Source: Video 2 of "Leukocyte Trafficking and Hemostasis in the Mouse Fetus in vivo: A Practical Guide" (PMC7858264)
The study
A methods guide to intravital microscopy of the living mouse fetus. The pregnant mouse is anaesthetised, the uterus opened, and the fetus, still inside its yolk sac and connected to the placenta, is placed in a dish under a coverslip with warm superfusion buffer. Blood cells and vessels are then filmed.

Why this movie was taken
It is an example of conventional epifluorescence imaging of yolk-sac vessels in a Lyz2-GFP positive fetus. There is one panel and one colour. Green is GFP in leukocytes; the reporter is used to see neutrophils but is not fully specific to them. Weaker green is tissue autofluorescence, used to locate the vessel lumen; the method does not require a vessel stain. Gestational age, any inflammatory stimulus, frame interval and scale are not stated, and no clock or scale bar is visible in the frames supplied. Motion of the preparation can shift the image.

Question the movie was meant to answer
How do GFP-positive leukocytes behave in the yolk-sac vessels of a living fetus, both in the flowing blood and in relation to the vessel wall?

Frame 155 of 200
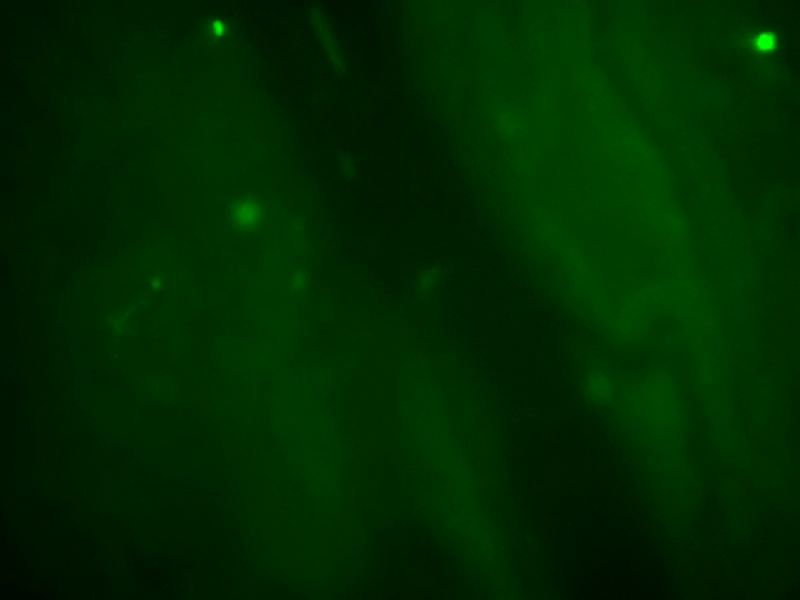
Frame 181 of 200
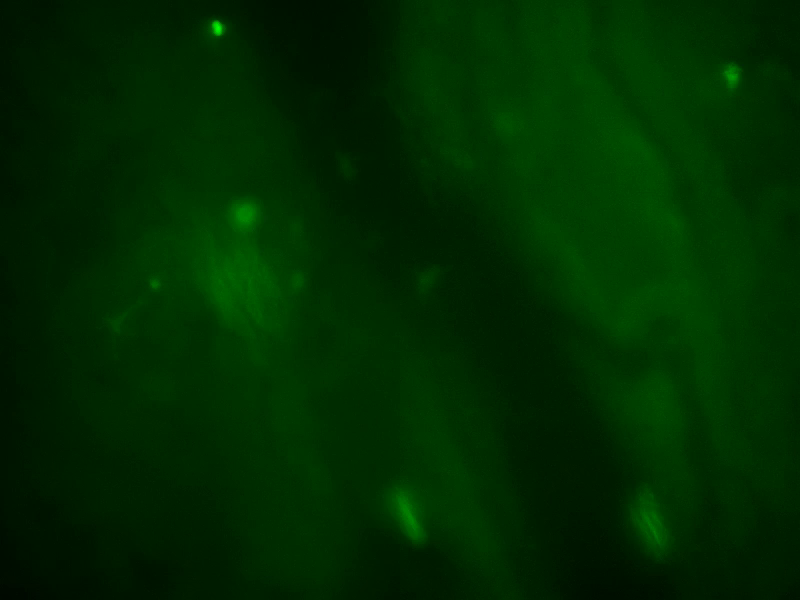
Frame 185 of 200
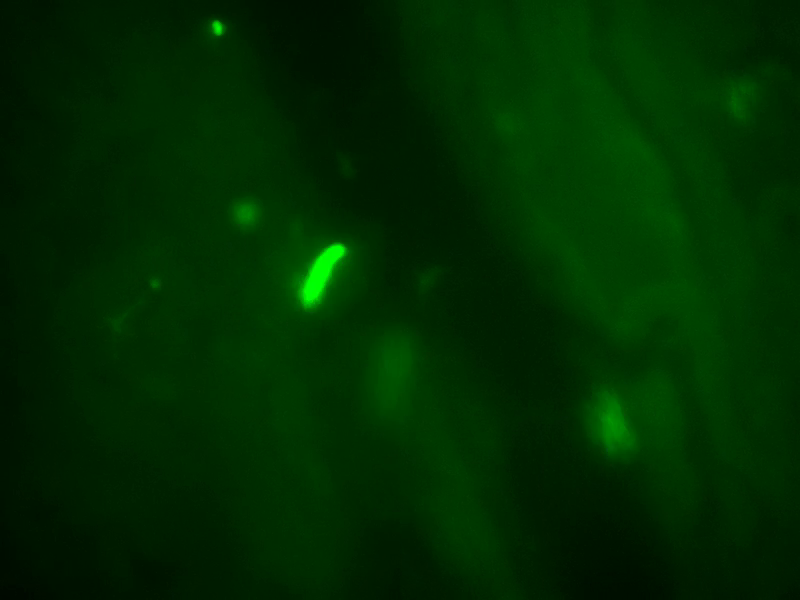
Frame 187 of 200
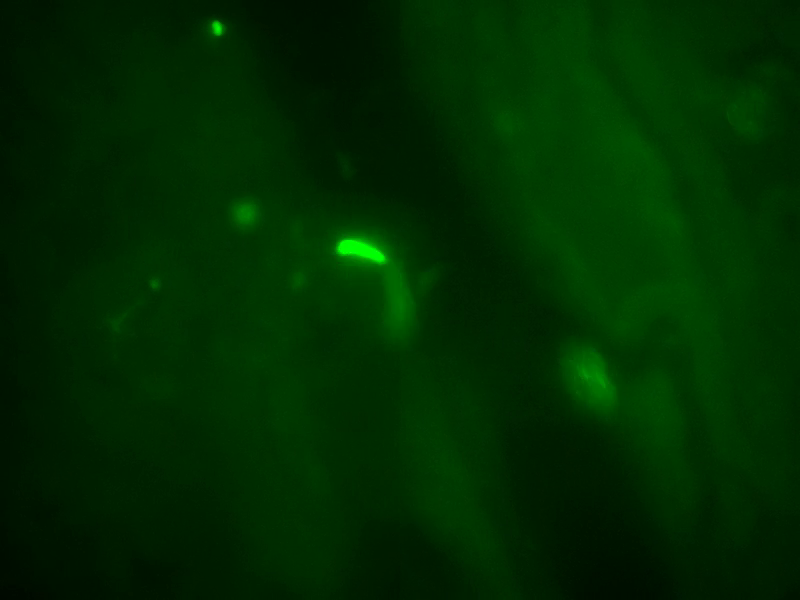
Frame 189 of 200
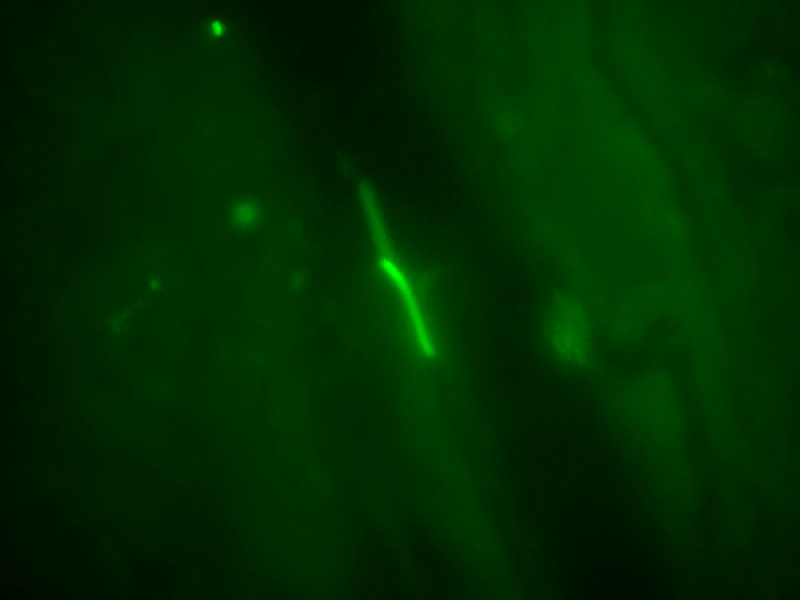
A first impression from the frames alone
Two leukocytes, about 50 frames apart, take the same route against trunk flow, revealing a vessel that crosses the trunk. Seen: in frames 133-147 and 183-199 a labelled cell emerges from a blurred glow, turns at the same bend and runs upstream while trunk cells pass the other way. The second cell stays sharp over lumen and wedge. Inference: a fixed small vessel rises from depth and loops over the trunk. It is invisible by autofluorescence, so cells over the dark lumen need not be in trunk blood, which matters for every rolling count made by this method.

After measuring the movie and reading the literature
Small vessel crosses yolk-sac trunk, flowing backwards
In one film, two glowing white blood cells about 50 frames apart take the same hairpin path across a large yolk-sac vessel against its flow, most likely inside a separate small vessel lying across it, an ordinary arrangement that the paper's own photograph of the yolk sac appears to show.

What could not be tested comes first. No z-stack, plasma dye, vessel marker or second preparation exists in the files, so depth order and vessel type stay open, and the count is two cells in one film. The other two movies are surgery and a rotating still volume.

Blood here flows up the trunk, fed by branches at the bottom: 180 of 195 measured steps are upward, and the downward ones come only when a very bright cell leaks into the trace. Two labelled leukocytes do something else. Each appears as a glow under the left flank, sharpens, turns through a tight arch at the lumen margin and runs down the picture and out of frame. All 16 of their measured steps go down. The first reader was right except for the exit, which is on the right slope of the wedge and not toward the left branch.

The two paths agree to a median of 3 px, with streaks about 10 px wide. Trunk streaks lie a median 26-33 px apart; 19 of 274 pairs are as close at a single level, so one level alone would prove little, but the match holds along the whole hairpin. Each exposure is stored twice, so the cells are 25 exposures apart.

The strongest evidence is one cell from the left branch that climbs through the same pixels while the second bright cell descends, followed by two more climbing cells. Opposite streams in one place mean two lumens. A separate crossing vessel is about 90% likely. That it lies above the trunk, or is an arteriole, is a guess. Against a simple feed, a third, blurred cell under the left flank moves up and away shortly before the second cell arrives.

This is ordinary anatomy. The paper's own photograph appears to show thin vessels looping across a thick, dark one in this membrane, and opposing flow in yolk-sac vessels is already pictured by Doppler OCT in a review. None of the four figures plots this film, and no passage read mentions crossing vessels. What is left as new is this single example.

The warning about every rolling count goes too far. Neither cell was slow or moving the right way to be counted as rolling in the trunk. Invisibility by tissue glow is also unproven: the first part of the route shows a weak dark step. A plasma dye with a z-stack would settle both depth and vessel type.

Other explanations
Recirculating or reversed flow in the trunk at the confluence: about 4%. For: the turn is near where branches join. Against: 180 of 195 trunk steps are upward, 1 cell passes the other way in the same pixels and exposures, and the reverse path runs out of frame. No scale or clock is given, so inertia cannot be calculated.

Side branch emptying into the trunk: about 3%. For: the path reaches the lumen margin from the left. Against: 2 of 2 cells then go against the trunk flow.

The crossing vessel is deeper than the trunk, not above it: about 35%, a sub-case of the claim kept. For: depth not measured. Against: 2 of 2 cells stay sharp, and cell 1 keeps its integrated light over lumen and wedge (18,000-23,000, frames 135-145).

Two cells sharing a path by chance: under 3%. For: 19 of 274 trunk-streak pairs are equally close at a single row. Against: agreement along the whole hairpin.

Crawling outside vessels: under 1%; the speed is that of flowing blood. Duplicate-frame, playback or drift artefact: under 1%.

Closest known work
Nearest opened: PMC7858264, the source. Fig. 2A appears to show small vessels crossing large ones in this tissue; what it lacks is flow and any link to leukocyte imaging.
PMC4138559 (opened, passages): Doppler OCT pictures of mouse yolk-sac vessels colour opposing flow directions. Same: opposite flow in the same tissue. Differs: early cultured embryos, no leukocytes, no superimposed lumens in the passages read.
PMC5758709 (opened, passages): intravital tracking of GFP macrophage precursors in yolk-sac vessels, about 210 um/s or rolling; no crossing vessel in the passages read.
PMC5078115 (opened, passages): review of yolk-sac rolling and adhesion across gestation; no overlap caveat in the passages read.
PMC6187095 and PMC10664725 (abstracts only): arteriovenous crossings are routine in the retina.
Not found or read: Sperandio 2013 (primary yolk-sac recruitment study) and le Noble 2004 (chick yolk-sac vessels; recalled only as a lead).
What is left as new: only this one example, in which two cells trace a counter-flow vessel across a trunk in an unstained film.

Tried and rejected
Vessel as a dark line, with a positive control and 200 shifted null paths: weak, step-like, not decisive. More cells on the route before frame 131: none, focus different. Pulsatile arterial flow from step size (42-96 px): both cells are slow at the bend and fast around y 300-400, so local narrowing would explain it; two cells and no clock cannot decide. My earlier statement that the crossing cells are as fast as or faster than trunk cells is dropped: the left-branch cell moves about 84-111 px per exposure by its centroids, faster than most of their steps. A single deep feed from the left: weakened by the up-moving blurred cell in frames 163-177. Published statement of the overlap problem: none in titles or abstracts searched.

